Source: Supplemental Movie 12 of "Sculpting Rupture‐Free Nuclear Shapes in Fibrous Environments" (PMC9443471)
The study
The authors let cells attach to and spread on suspended, fibronectin-coated polystyrene fibers of controlled diameter and spacing, as a model of fibrous extracellular matrix, and examine the cytoskeleton, contractile force, nuclear shape and the integrity of the nuclear envelope.

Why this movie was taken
It tests cells with a weakened nuclear lamina. The cells are C2C12 mouse myoblasts with shRNA knockdown of lamin A/C, expressing mCherry with a nuclear localisation signal (NLS; the on-screen label spells it "NSL"). Red is NLS mCherry, which enters intact nuclei and can spill into the cytoplasm if the envelope opens; grey is transmitted light. Single panel, labelled "small diameter fibers"; the exact diameter is not given. Thin fibers run horizontally; the two bright vertical lines are thicker support fibers, about 250 µm apart by design. Methods state one image every 3 min; the clock runs from 00:00 to 01:57, read as h:min. A scale bar is drawn but its length is not given.

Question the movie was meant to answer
In lamin A/C knockdown cells on small-diameter fibers, where is the NLS mCherry signal over time, and does its distribution change?

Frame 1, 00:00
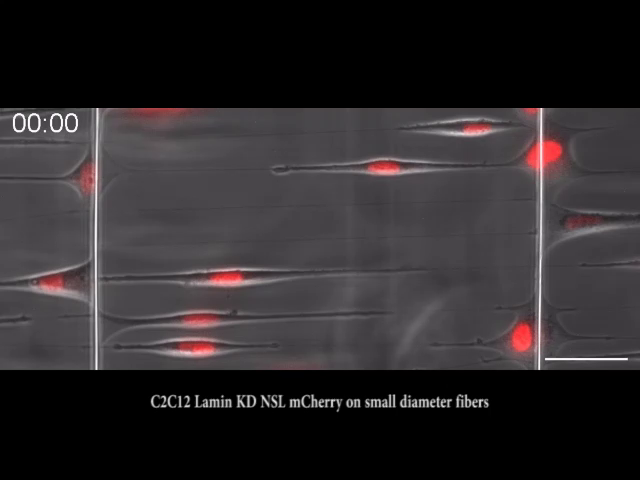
These myoblasts have wrapped themselves along fibronectin-coated fibers and pulled out into spindles, with long thin processes reaching fore and aft from a swollen middle that houses the nucleus. On such fibers, integrin adhesions grip the matrix and actomyosin tension runs along the cell axis, squeezing the nucleus from its flanks. Lamin A/C normally stiffens the nuclear envelope against that load; with it knocked down, the envelope should deform and rupture more easily. Importins concentrate NLS mCherry in the nucleus, so the reporter tests the barrier: a tear would let it flood the cytoplasm, and resealing would let import gather it back.

At the start, most spindle cells between the support fibers hold the reporter in a compact nucleus drawn out along the fiber, with little in their processes, so their envelopes are probably largely sealed. In the lowest spindle, one end of the nucleus is dimmer than the other, perhaps a fold, a lobe or uneven thickness. Cells at the thick support fibers have more varied nuclei, two of them broader and very bright. Some there show faint reporter around the nucleus, and one beyond the right support has a dim, grainy nucleus; this could be earlier leakage, low expression or out-of-focus light, which one frame cannot separate.

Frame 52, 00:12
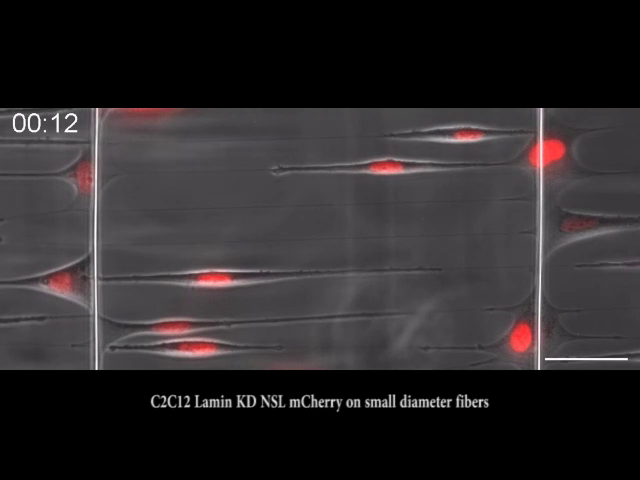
The spindle cells are moving their nuclei along the fibers without visibly spilling their contents. The fastest is the cell just above the lowest spindle: over 12 minutes its nucleus travels toward the left support, roughly 16 µm if the supports are 250 µm apart, gathering speed as it goes, while its far process stays extended. The nucleus is therefore being carried forward within a cell still anchored behind, probably by actomyosin pulling through LINC complexes toward the broad, sheet-like front at the support; pushing from the rear could also contribute. The cell and its fiber also bow toward the lowest spindle, consistent with contractile load.

Its neighbour above moves more slowly in the same direction, whereas the lowest nucleus barely moves, and the contrast between its ends begins to fade, which suits tilt or uneven thickness better than a fixed defect. Just outside the left support, a cell advancing about 5 µm into its own widening front lets its nucleus broaden by about 2 µm. NLS mCherry stays concentrated in the moving nuclei, so transport has not caused a detectable rupture. At the right support, the upper bright nucleus straddles the thick fiber, but its shallow waist lies several micrometres beyond the fiber, so it is probably a lobe or fold of the nucleus and not a dent pressed by that fiber. The grainy nucleus beyond remains dim, with no sign of recovery.

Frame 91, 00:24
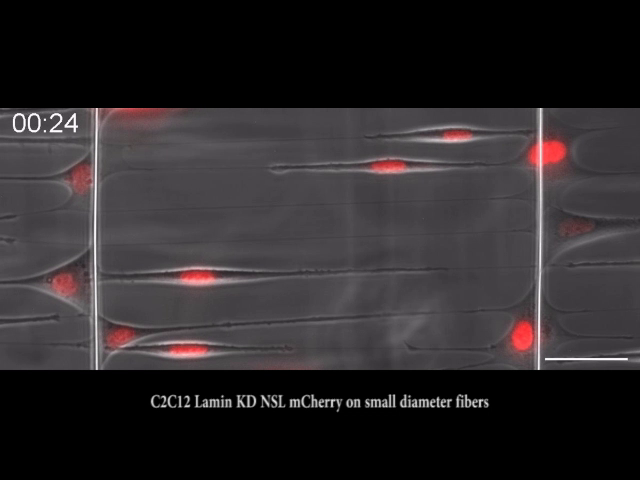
The fast cell has finished hauling its nucleus out of the narrow spindle and into its broad front at the left support. The nucleus covers nearly 30 µm, assuming 250 µm between supports, with most of it in the first six minutes before it slows near the support. As it enters the sheet, it shortens from about 22 to 18 µm and widens slightly, becoming a shorter, tilted oval, so part of its elongation was imposed by squeezing along the fiber and relaxes within minutes; probably lateral compression eases where the cell fans out.

Its NLS mCherry keeps its brightness and a clear nuclear boundary, and no wave of reporter fills the long trailing process. Reshaping and fast transport have therefore caused no detectable leak, although a very small one cannot be excluded.

The nucleus above advances about 10 µm while staying elongated and bright, as expected if it is still confined. The lowest nucleus drifts about 5 µm toward the left support, and its two ends now carry nearly equal reporter, further favouring tilt or thickness over a fixed defect.

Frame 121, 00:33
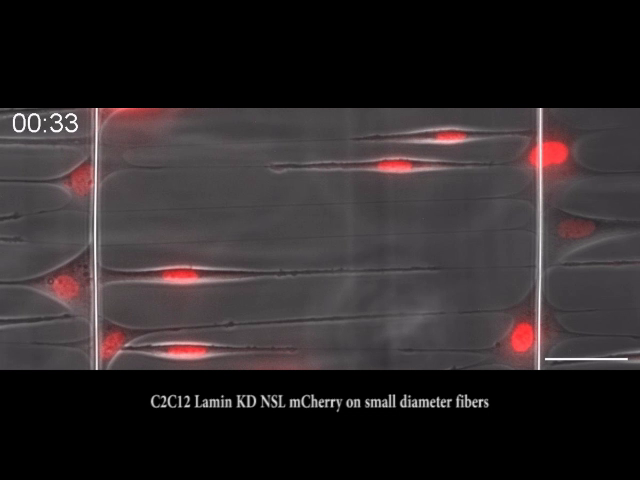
The fast cell has shifted from hauling its nucleus to turning it. The nucleus creeps only about 6 µm closer to the left support, but within the broad front it swings from lying near the thin fiber's axis to a steep tilt, still as an oval. Actomyosin in a front spread along the support probably now pulls in a new direction, though the cell's curved margin could also be steering the nucleus.

The spindle above is speeding up: its nucleus covers about 10 µm, nearly half of it in the last three minutes, while its leading process flares at the support and its rear tip withdraws slightly. This nucleus remains elongated. The two upper spindles inch their nuclei in opposite directions, so each cell sets its own polarity.

NLS mCherry stays nuclear, with no detectable spill. The grainy nucleus broadens as its own cell spreads beside the right support, again linking nuclear shape to cell shape. It also looks brighter, but the reporter channel lifts field-wide at 00:33, so this is not evidence of re-import.

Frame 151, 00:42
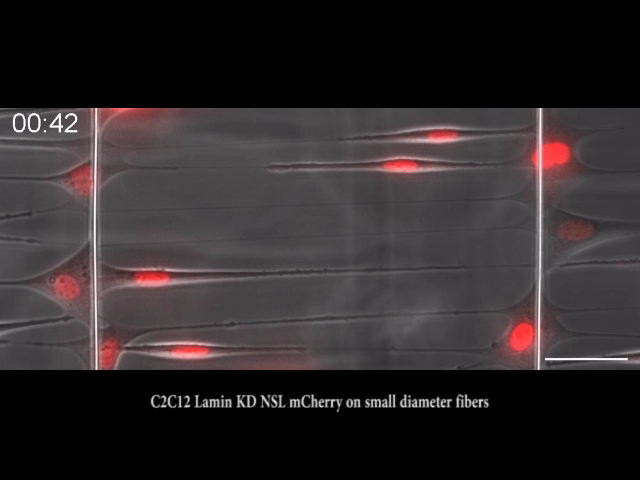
The spindle above the fast cell is now the quickest mover, hauling its nucleus about 16 µm toward the left support in nine minutes (using the 250 µm spacing), without a clear pause. Its far tip meanwhile grows roughly as far the opposite way along the fiber, so the rear withdrawal noted at 00:33 did not continue and the cell lengthens at both ends of its transport path. A nucleus advancing while the rear lengthens argues against a retracting tail pushing it. Probably actomyosin ahead of the nucleus pulls it toward the flared front, though contraction just behind it could still help. It remains elongated, as its stretch of fiber is still narrow.

The earlier fast cell completes its nuclear turn: the nucleus is still oval but now lies nearly parallel to the support, consistent with the cell's main tension or confinement having shifted to that thicker fiber.

NLS mCherry remains concentrated in the travelling nuclei. A faint halo persists around many nuclei, moving or not, together with the field-wide lift seen at 00:33, so it points to exposure or focus and not to a flood from torn envelopes. The bright nucleus at the right support edges outward, and its waist moves with it, which favours a stable lobe over an imprint of the fiber.

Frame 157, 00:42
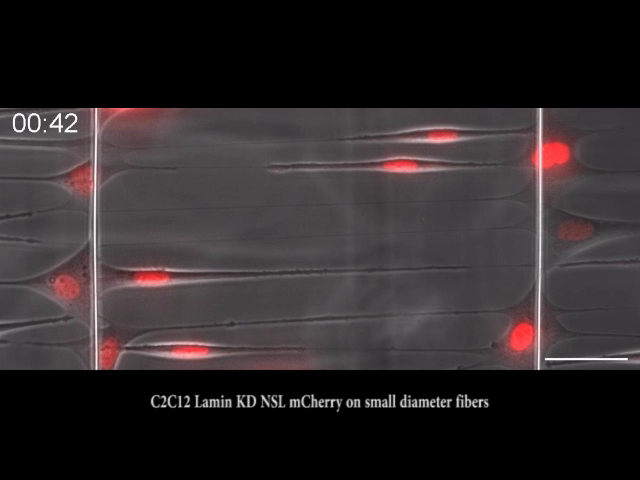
The system has not advanced: the clock still reads 00:42, and every nucleus, process tip and reporter boundary sits where it did, so these are repeats of one time point. The stillness therefore does not mean that the quick spindle has stalled, and it says nothing new about whether any envelope has leaked or resealed.

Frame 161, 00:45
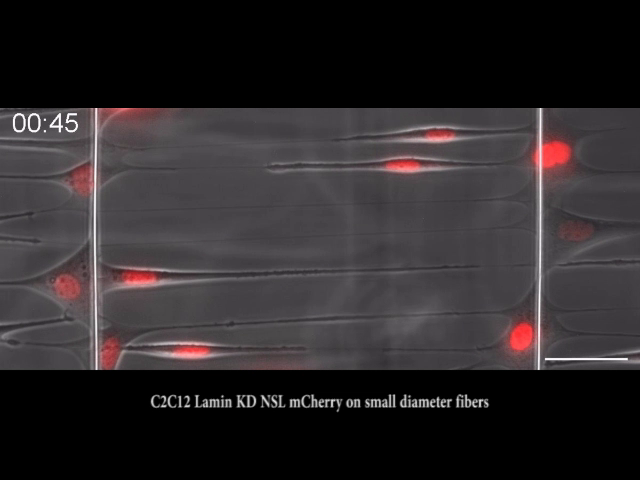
The quick spindle keeps drawing its nucleus toward the left support, about 6 µm in three minutes (using the 250 µm spacing), at or slightly above its earlier average pace. Its far tip advances a similar distance the other way, so the cell lengthens behind its nucleus. That again argues against a retracting tail driving the motion; actomyosin ahead probably pulls, while the far process grows independently.

The nucleus is now entering the widening base of the front, yet it stays elongated and blunt-ended. Its neighbour rounded more as it entered its front, so this nucleus may still be held by tension or by the cell's flanks. NLS mCherry keeps a sharp nuclear boundary with no surge into the process, so there is no detectable rupture here.

The earlier fast cell's nucleus stays parked beside the support, showing that its transport has paused. The two upper nuclei still inch in opposite directions, by 1–2 µm each.

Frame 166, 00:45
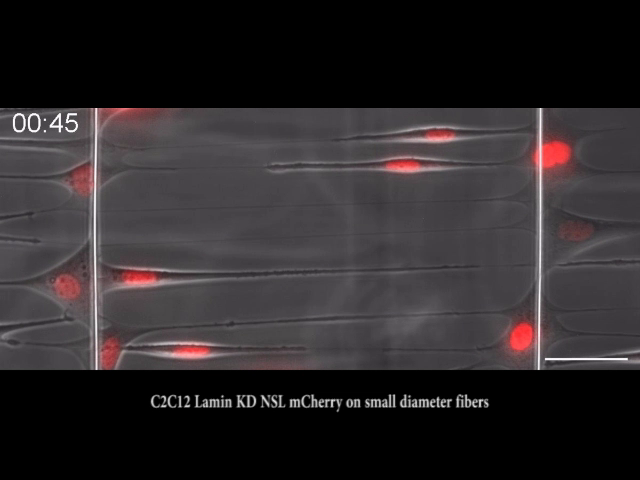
The cells have had no time to act: the clock still reads 00:45, and every nucleus, process tip and reporter boundary is unchanged, so this is the same time point repeated. The quick spindle has not stalled, and nothing new can be said about leakage or resealing.

The held image does allow one comparison across the left support. The broad cell just outside it, spread between the support and a thin fiber, keeps a rounder, dimmer nucleus than the quick spindle's, which is still stretched along its fiber. That fits cell shape setting nuclear shape, with probably less squeezing from the flanks in a spread cell. The rounder nucleus still stands out from its cytoplasm, where faint reporter is visible. Its dimness could reflect flattening, lower expression or an earlier small leak, and one time point cannot separate these.

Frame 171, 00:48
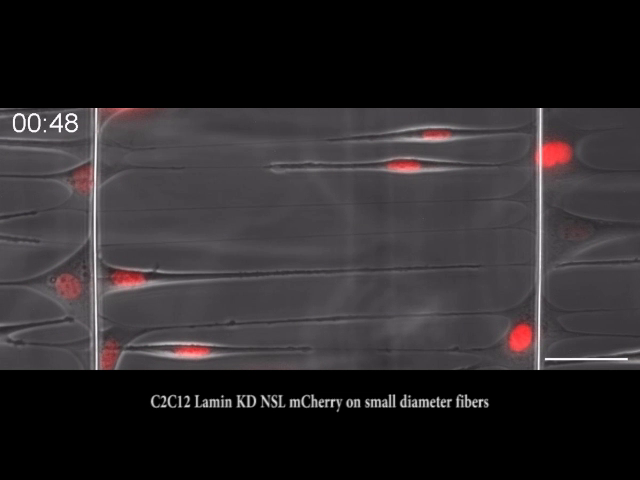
The quick spindle is delivering its nucleus into the broad front at the left support, covering another 6 µm or so in three minutes (250 µm spacing), with no sign of slowing. Its far tip gains only 1–2 µm this time, so nuclear speed does not depend on how fast the rear process grows, which fits a pull from ahead. The leading end of the nucleus now looks slightly broader than the trailing end, matching the funnel of the cell around it; probably the flanks release it end first. A short spike has appeared on the cell's flank just behind the nucleus, perhaps a side protrusion, though adhering debris is possible.

NLS mCherry keeps its nuclear boundary in this cell, without a visible spill. The grainy nucleus fades sharply, and the broad cell's cytoplasmic haze weakens too, but reporter also drops in other cells, so neither fresh leakage nor re-import can be concluded.

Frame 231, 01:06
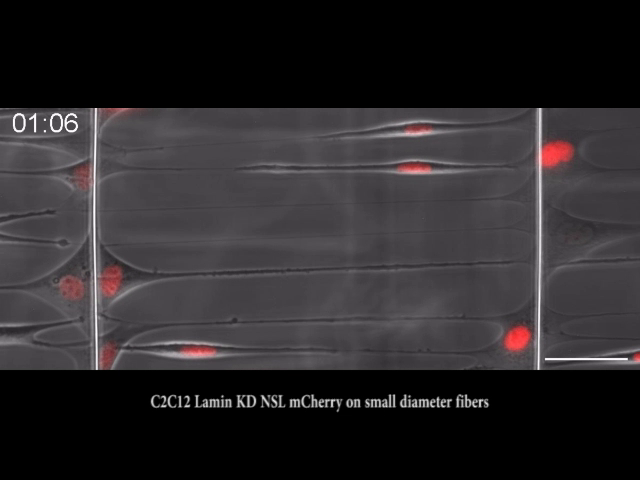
The quick spindle has completed its transport and reshaped and turned its nucleus beside the left support. The nucleus covers about 9 µm (250 µm spacing), about half of it in the first three minutes. As it slows, it shortens and widens by 00:54, then turns until its long axis lies nearly along the support by 01:06. This repeats the earlier fast cell's sequence, strengthening the idea that the broad front relieves flank squeezing and redirects tension toward the thicker fiber. The far process meanwhile grows toward the right support, so the cell stays stretched across the gap.

The two upper nuclei continue in opposite directions, about 10 and 6 µm, staying elongated. The second spindle from the top also extends its far process about 12 µm away from its nucleus, so lengthening behind a moving nucleus is not peculiar to one cell. The lowest spindle sends its right-hand process toward one from the lower cell at the right support, and the bare fiber between them shrinks from nearly 40 to about 13 µm.

NLS mCherry dims in the parked nucleus, but so does reporter in spindles elsewhere; its edge stays clear and its process does not brighten, so exposure or focus explains most of the loss, with flattening perhaps the rest. Dark spots within are probably nucleoli excluding reporter. The grainy nucleus fades with the field, giving no evidence of leakage or repair.

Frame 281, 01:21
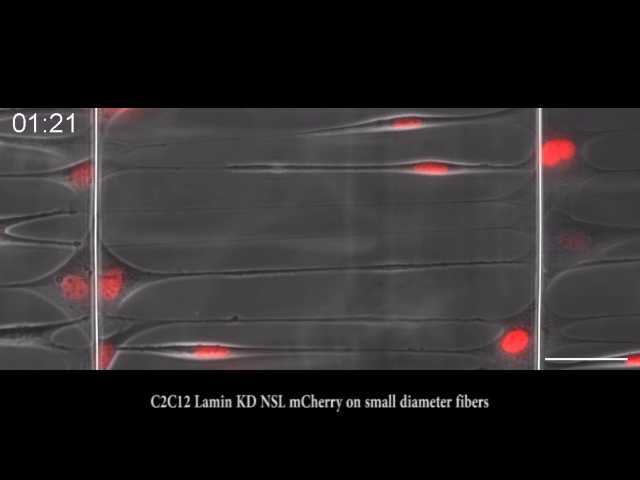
Nuclear transport now centres on the confined spindles, while the nucleus parked at the left support is reshaped in place. The lowest cell, whose nucleus had been creeping away from that support, speeds up and moves it about 7 µm (250 µm spacing), over half of it in the last six minutes. The acceleration starts as its process reaches the one from the lower cell at the right support, with no bare fiber visible between them by about 01:18. Contact could give the cell new anchorage to pull on, but the timing alone does not prove it. It runs opposite to the two earlier fast cells, so the left front does not dictate direction. The upper two nuclei keep diverging, by about 6 and 9 µm, and the second again lengthens its far process by a similar distance; all three nuclei stay elongated.

The parked nucleus broadens from an oval into a blunt wedge matching its flared cell, without advancing. Uneven tension or contact with the support could shape it, and a softened lamina would permit this, though tilt could contribute.

NLS mCherry stays nuclear. A faint halo around the parked nucleus at 01:21 coincides with brighter, softer nuclei elsewhere, and the grainy nucleus brightens along with them, so focus or exposure explains both better than leakage or re-import.

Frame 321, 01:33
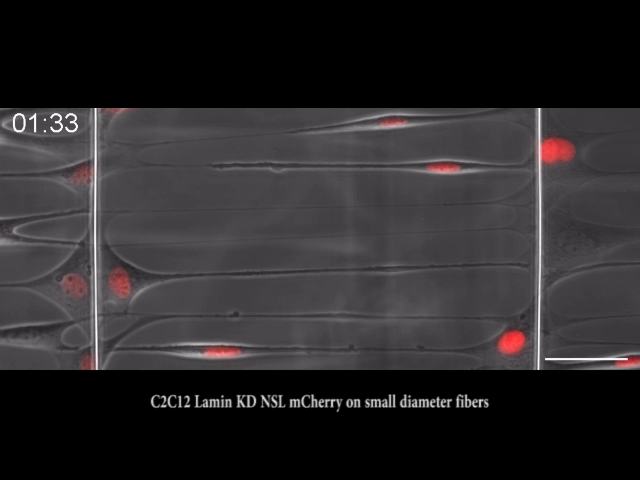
The earlier fast cell resumes nuclear transport, carrying its nucleus outward across the thick left support. The nucleus moves roughly 9 µm (250 µm spacing), straddling the support by 01:27 and lying mostly outside it by 01:33. It is partly cut off by the field edge, but keeps visible reporter, so the crossing causes no obvious rupture. Its earlier stop was therefore a pause.

The quick spindle's nucleus does the reverse, backing about 5 µm off the support as its wedge rounds into a tilted oval. This favours contact with the support, or tension there, as the cause of the wedge. A curved edge opens below it by 01:33, perhaps where the sheet is pulling back.

The lowest nucleus keeps moving away from that support, and the upper two keep diverging, each by 6–8 µm.

The grainy nucleus nearly vanishes at 01:30, but reporter drops field-wide then and its cytoplasm does not brighten, so exposure or focus explains this better than leakage.

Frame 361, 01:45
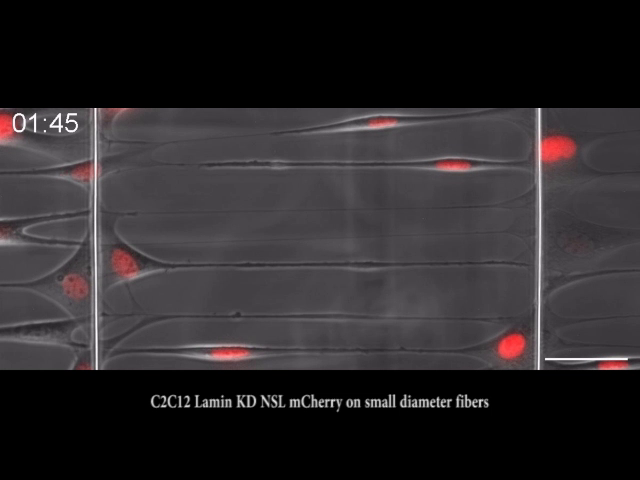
The quick spindle loses much of its lower foothold, which had reached the neighbouring thin fiber beside the left support, and the release carries its nucleus sideways. The nucleus shifts about 5 µm over the first nine minutes, then roughly 8 µm along the support in the last three (250 µm spacing). At that point the cell's lower margin pulls up against it, leaving a thin strand still tied to that neighbouring fiber, probably a retraction fiber. The cell's process and its fiber also rise and straighten, easing the earlier bow. Together these favour failure of lower adhesions and recoil of stored tension over ordinary transport, and they support the sheet withdrawal I suggested at 01:33.

The nucleus stays oval and tilted, with dark nucleolar spots and a clear NLS mCherry boundary, so even this abrupt unloading brings no detectable rupture.

The upper two nuclei keep diverging by 5–6 µm each, while the lowest slows after about three minutes. The grainy nucleus faintly reappears as reporter brightens across the field, so re-import is not needed to explain it.

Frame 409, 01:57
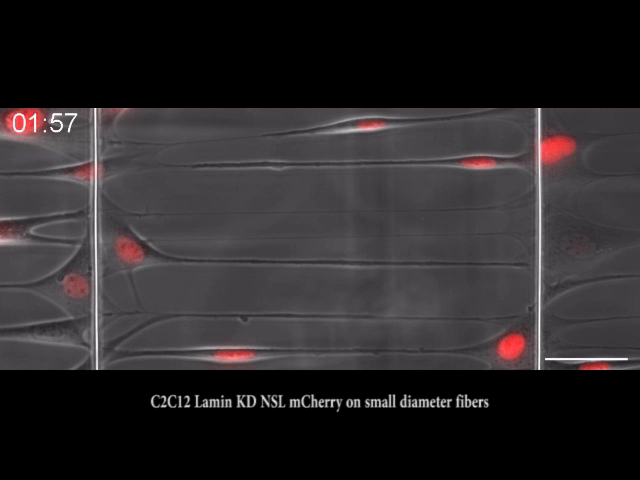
The quick spindle keeps shifting its weight away from its lost foothold. Its nucleus moves roughly 8 µm farther along the left support by 01:54 (250 µm spacing), then holds. The lower strand remains taut as the cell spreads on the opposite side toward the next thin fiber. Recoil alone, which I favoured at 01:45, should fade quickly, so actomyosin pulling toward new adhesions probably takes over. The nucleus becomes rounder, as expected if pull along its old axis has eased.

The second spindle from the top accelerates, carrying its still-elongated nucleus about 15 µm toward the right support, fastest in the last three minutes, while its far tip grows about 6 µm the other way; as in the quick spindle earlier, tail retraction is not what drives the nucleus. The topmost continues oppositely by about 7 µm, while the lowest almost stalls. The earlier fast cell's nucleus leaves the field, so its fate is unknown.

NLS mCherry stays nuclear in the tracked cells to the end, despite lamin A/C knockdown. In lamin A/C-deficient fibroblasts, nuclear reporter lost in a rupture returned with an average half-time near 54 minutes, and about 13 minutes in the fast group (PMC4962089), so a substantial rupture should have spanned several images here; a small leak could still escape. The grainy nucleus brightens and fades with other nuclei, so its changes do not reveal a leak, though its earlier history is unresolved.

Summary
Myoblasts grip the fibers and pull themselves into spindles, in which tension and narrow flanks probably stretch the nucleus. With lamin A/C knocked down, these nuclei still travelled and reshaped repeatedly. The cell above the lowest spindle carried its nucleus to the left support by 00:24, turned it by 00:42 and resumed outward transport by 01:33. The spindle above it hauled its nucleus over 60 µm leftward by 01:06 (250 µm spacing) while its far process lengthened. The second spindle from the top did the same toward the right support, its far tip growing about 40 µm after 00:45 as its nucleus moved about as far the other way. A retracting tail is therefore an unlikely driver; actomyosin pulling from ahead is probable, but no force was measured. In the broad front the quick spindle's nucleus shortened, widened and turned. Around 01:45 that cell lost much of its foothold on a neighbouring thin fiber, and its nucleus shifted along the support. The two upper spindles moved their nuclei oppositely by roughly 50–60 µm, and the lowest reversed its early drift from about 00:39. Nuclei in spindles stayed elongated, whereas those in spread cells were rounder, so cell geometry appears to set much of nuclear shape.

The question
NLS mCherry stayed mainly nuclear in the tracked spindle cells, during both confinement (00:00, 00:33, 00:45) and spreading at the support (01:21, 01:57). No clear, sustained nucleus-to-cytoplasm redistribution appeared. Brightness changed, but largely together across the field: faint halos came and went around many nuclei at once, at 00:33–00:42 and around 01:21. The grainy nucleus beyond the right support nearly disappeared at times, yet it brightened and faded in step with the dim nucleus just outside the left support, throughout the movie. A weak reporter near the display's dark limit, under changing exposure or focus, explains this without a leak; flattening as the cell spread may add to it. By comparison, in the paper's movie of C2C12 cells in a microfluidic device, reporter is plainly visible along the processes outside the nucleus. Ruptured lamin A/C-deficient fibroblast nuclei elsewhere took tens of minutes on average to recover their reporter (PMC4962089), so a large rupture would probably have been seen here, but small leaks could be missed. Without a control or knockdown measurement here, the movie cannot show how lamin loss affects rupture frequency.

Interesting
First, neighbouring spindles send nuclei in opposite directions, and the lowest reverses. Its process meets one from the lower cell at the right support around 01:15, just as its nucleus accelerates that way. Polarity may be set cell by cell through adhesion, contact and actomyosin balance. I am confident in the motion, less so in the cause. Myosin reporters, local laser cutting ahead of or behind the nucleus, and LINC disruption would test it.

Second, nuclei shorten or widen within minutes of entering a broad front, without all becoming round, which suggests their elongation is partly reversible without normal lamin A/C. The shape change is clear in the two cells at the left support, and the nucleus just outside it also broadens early on. The mechanism is uncertain. Three-dimensional imaging with controlled spreading, in control and knockdown cells, would separate true recovery from flattening or tilt.

Third, the upper bright nucleus crosses the thick right support without obvious reporter loss and becomes more clearly two-lobed. Its waist lies several micrometres beyond the fiber from early on and moves outward with the nucleus, so a pre-existing lobe or fold is more likely than a dent made by that fiber; my confidence is moderate. Lamin A/C-null nuclei elsewhere lost their overall shape and became entangled around slender posts (PMC9376816), which this nucleus did not do, but its knockdown level is unknown. Envelope and chromatin markers, plus lamin A/C rescue, would test this.

